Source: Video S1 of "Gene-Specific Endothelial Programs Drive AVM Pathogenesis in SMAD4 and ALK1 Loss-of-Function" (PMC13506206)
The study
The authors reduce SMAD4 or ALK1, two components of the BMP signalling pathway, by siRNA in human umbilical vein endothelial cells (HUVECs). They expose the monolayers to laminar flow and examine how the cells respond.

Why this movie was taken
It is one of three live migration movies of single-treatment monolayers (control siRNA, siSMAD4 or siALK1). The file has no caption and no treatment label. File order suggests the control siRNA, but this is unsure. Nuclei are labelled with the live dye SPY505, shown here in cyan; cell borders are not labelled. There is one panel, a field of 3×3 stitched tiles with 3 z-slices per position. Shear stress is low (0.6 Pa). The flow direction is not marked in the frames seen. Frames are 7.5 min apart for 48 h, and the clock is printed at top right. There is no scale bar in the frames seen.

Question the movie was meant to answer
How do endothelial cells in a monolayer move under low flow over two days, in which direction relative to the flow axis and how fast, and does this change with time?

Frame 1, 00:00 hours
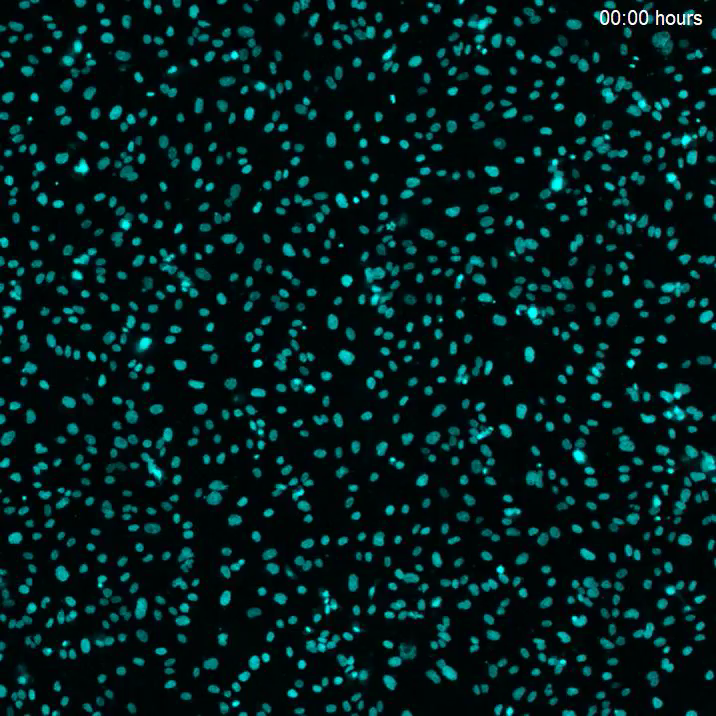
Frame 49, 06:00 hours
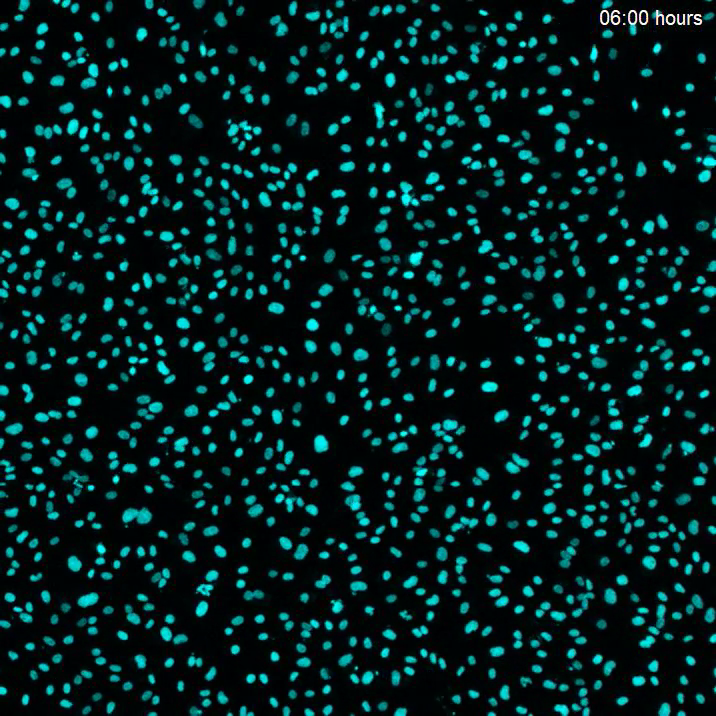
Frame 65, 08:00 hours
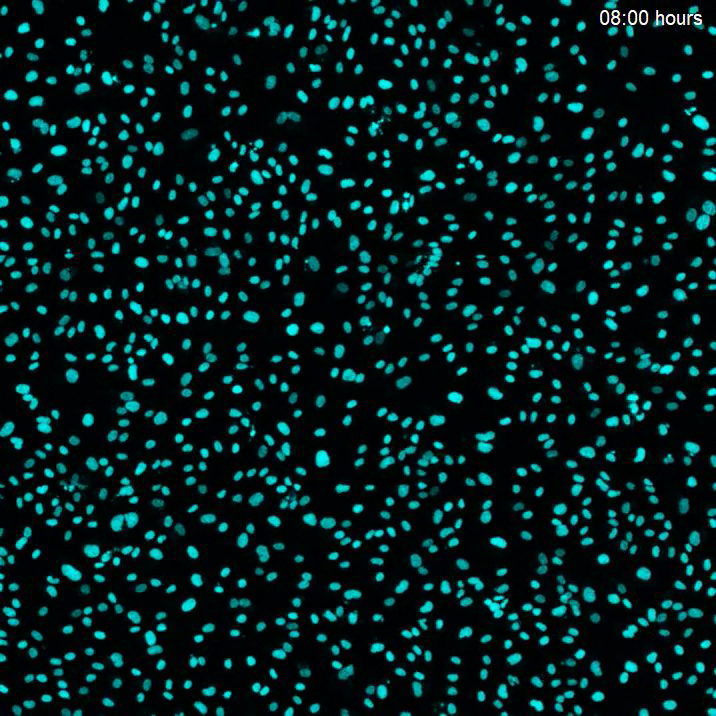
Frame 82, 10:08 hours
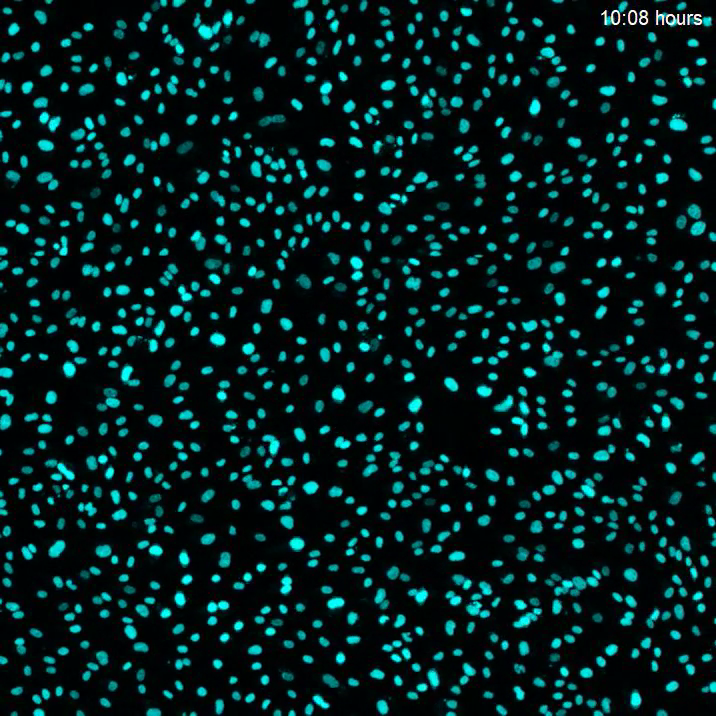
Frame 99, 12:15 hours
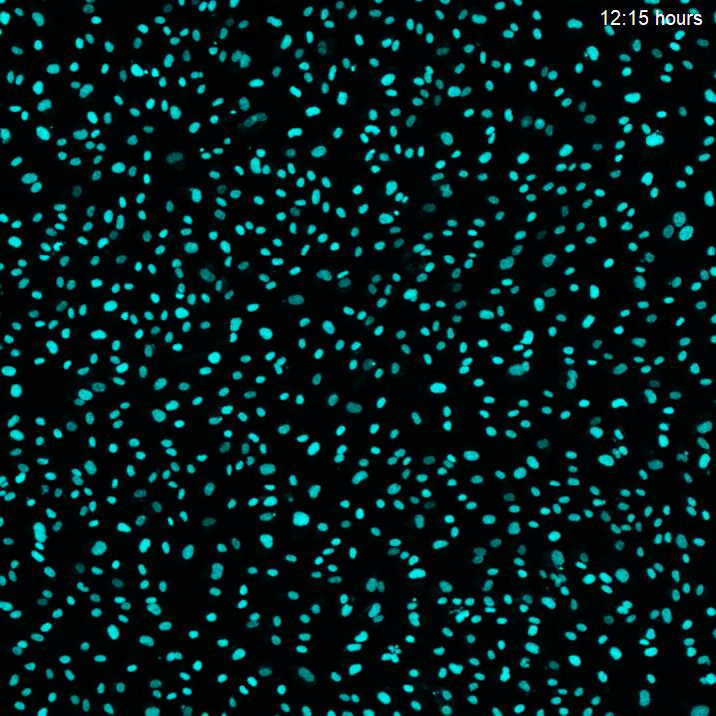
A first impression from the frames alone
Directional bias appears, weakens, then returns as nuclei align. Seen: cells favour one side in the first hours (about 45% versus 13%), lose much of that bias at 14:00-22:00, then reach about 70% as nuclear alignment climbs from 53% to about 70%. Median speed changes far less than agreement. Inference: an early transient polarity response may be separate from a later stable one supported by cell orientation. The recovery begins near the lowest nuclear number (about 870), so reduced crowding or reseeding by division could also release it.

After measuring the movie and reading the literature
Endothelial cells lose, then regain, a shared direction
In one movie of vessel-lining cells under gentle flow (probably lacking SMAD4), most cells first move to one side, then for about eight hours move almost equally both ways along the same axis, and finally return to the first side as their nuclei align.

Endothelial cells under flow choose an axis, along the stream, and a sense, upstream or downstream. In this single movie the two come apart, but the cause is untested: there is no replicate, no no-flow control and no fixed landmark.

The observation holds. Nuclei favour the left early (44% against 13%), lose most of that at 14-22 h (about 38% against 27%) and then commit to it (about 70%), while speed changes less. Leftward tiles go from 34 of 36 to 22 of 36 to 36 of 36, with separate bootstrap intervals. Other lags and patch correlation agree.

The weak phase is not a pause. Heading stays on the axis; at 14-18 h 43% of 604 tracked nuclei go left and 31% right. Of 171 going right at 18-22 h and still tracked, 65% later go left.

By file order and behaviour this is probably siSMAD4, not control, with left as upstream; both are inferences. The two other monocultures also shift rightward at 12-22 h; the probable control truly reverses, as the paper reports. I favour a shared downstream-biased phase that reverses controls and only balances the stronger upstream drive here. The paper says siSMAD4 cells stayed upstream throughout; its velocity plot might show the dip, but I could not view it.

Several results count against me. None of three cocultures shows the dip, including the probable siSMAD4 one. The paper's siSMAD4 Golgi stay upstream at 16 h. From dip to late phase, velocity quantiles shift almost together (2.9-4.7 px/h), as slow slide creep would do. A nuclear-size test of creep was inconclusive because its intervals overlap. Against creep alone: jitter is uncorrelated between movies, cocultures lack the shift, and the control reversal is reported over six experiments. I leave creep about 20% as sole cause.

The first reader's cause is half supported. An early response exists without nuclear alignment. Alignment does not lead the recovery: bias reaches half-rise at 25 h, alignment at 27 h, though one curve cannot fix the order. Crowding fits poorly: recovery starts while numbers still fall, and local density predicts direction weakly.

What remains new is modest: a near-loss of upstream bias in one probable siSMAD4 sheet, where the paper describes continuity. The authors' six siSMAD4 experiments, aligned to a fixed landmark, would decide it.

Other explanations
1. Slow slide or stage creep toward +x: sole cause about 20%, contribution about 35%. For: from 14-22 h to 26-30 h all vx quantiles move together (5th to 95th differ by 2.9, 4.0, 4.7, 4.5, 3.3 px/h), nearly what a frame shift would give; vx spread stays near 7 px/h; opposite streams and later switching could survive such a shift; all monocultures move the same way; s010 moves almost as a block, its slowest nuclei too (2.1 vs 2.7 px/h); subtracting s012's mean vx flattens much of the dip, subtracting s010's moves it to 6-12 h (inference). Size test inconclusive: drop from early phase 2.7 [2.1,3.2] px/h in the smaller half, 0.65 [-1.2,2.4] in the largest 10%, overlapping; against the late phase 3.65 [3.1,4.2] and 2.5 [1.0,4.0]. Against: frame-to-frame shifts do not correlate between movies; cocultures on the same kind of setup show no such shift; from 3-6 h to 14-22 h the 5th percentile moves only 0.9 while the median moves 3.1; the +x motion in s010 and s012 (1.6-2.7 px/h) is less than the main movie's change; and the paper reports the control reversal as a mean over n=6 experiments.

2. Crowding release by cell loss: about 10%. For: count minimum near recovery; at 18-22 h denser areas move less leftward (rho 0.18). Against: recovery starts about 22 h, before the 24.5 h minimum; the bias weakens while counts fall; density rho is -0.03 to 0.18 elsewhere.

3. Alignment drives recovery: about 15%. For: both rise at 22-32 h; aligned nuclei are more biased (-0.68 vs -0.40 at 26-30 h). Against: no alignment lead; early bias without alignment.

4. Two populations (incomplete knockdown): about 10%. For: at 14-22 h the largest tenth of nuclei stay at -4.3 to -4.7 px/h, the smallest quartile near 0. Against: most right-moving cells turn back; area rho only -0.11 to -0.20; no knockdown readout.

5. Chance wandering of streams in one field: not excluded without replicates.

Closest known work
Nearest: PMC13506206 (opened). Same experiment; control biphasic course reported, siSMAD4 described as continuous. Left as new: a near-loss of bias in one probable siSMAD4 movie, with motion still axial, and the order of heading and alignment.
PMC11741317, preprint (opened at search terms): controls go against flow, reverse, stop by 48 h; siSMAD4 continues. Same difference.
PMC7960671 (opened at search terms): HUVEC alignment and polarity can occur independently, fixed endpoints. Same: axis and sense separate. Differs: no migration time course in the passages read.
Abstract openings only, not opened: PMC4798962 (Wnt5a/Wnt11 loss lowers the shear for migration against flow), PMC3798183 (polarity against flow at a shear-dependent rate), PMC9165505 (bistable alignment, polarization set by flow direction), PMC13731646 (shear gradients give directional migration against flow).

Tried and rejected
Stage jumps and repeated frames: none. Full-field phase correlation timed out; replaced by tracking and patch correlation. Motility-intercept drift test: uninformative. Nuclear-size drift test: inconclusive; my first draft misread its intervals as separate, they overlap. Local density: weak. Alignment first: not supported. Control-siRNA label: unlikely by file order and behaviour.

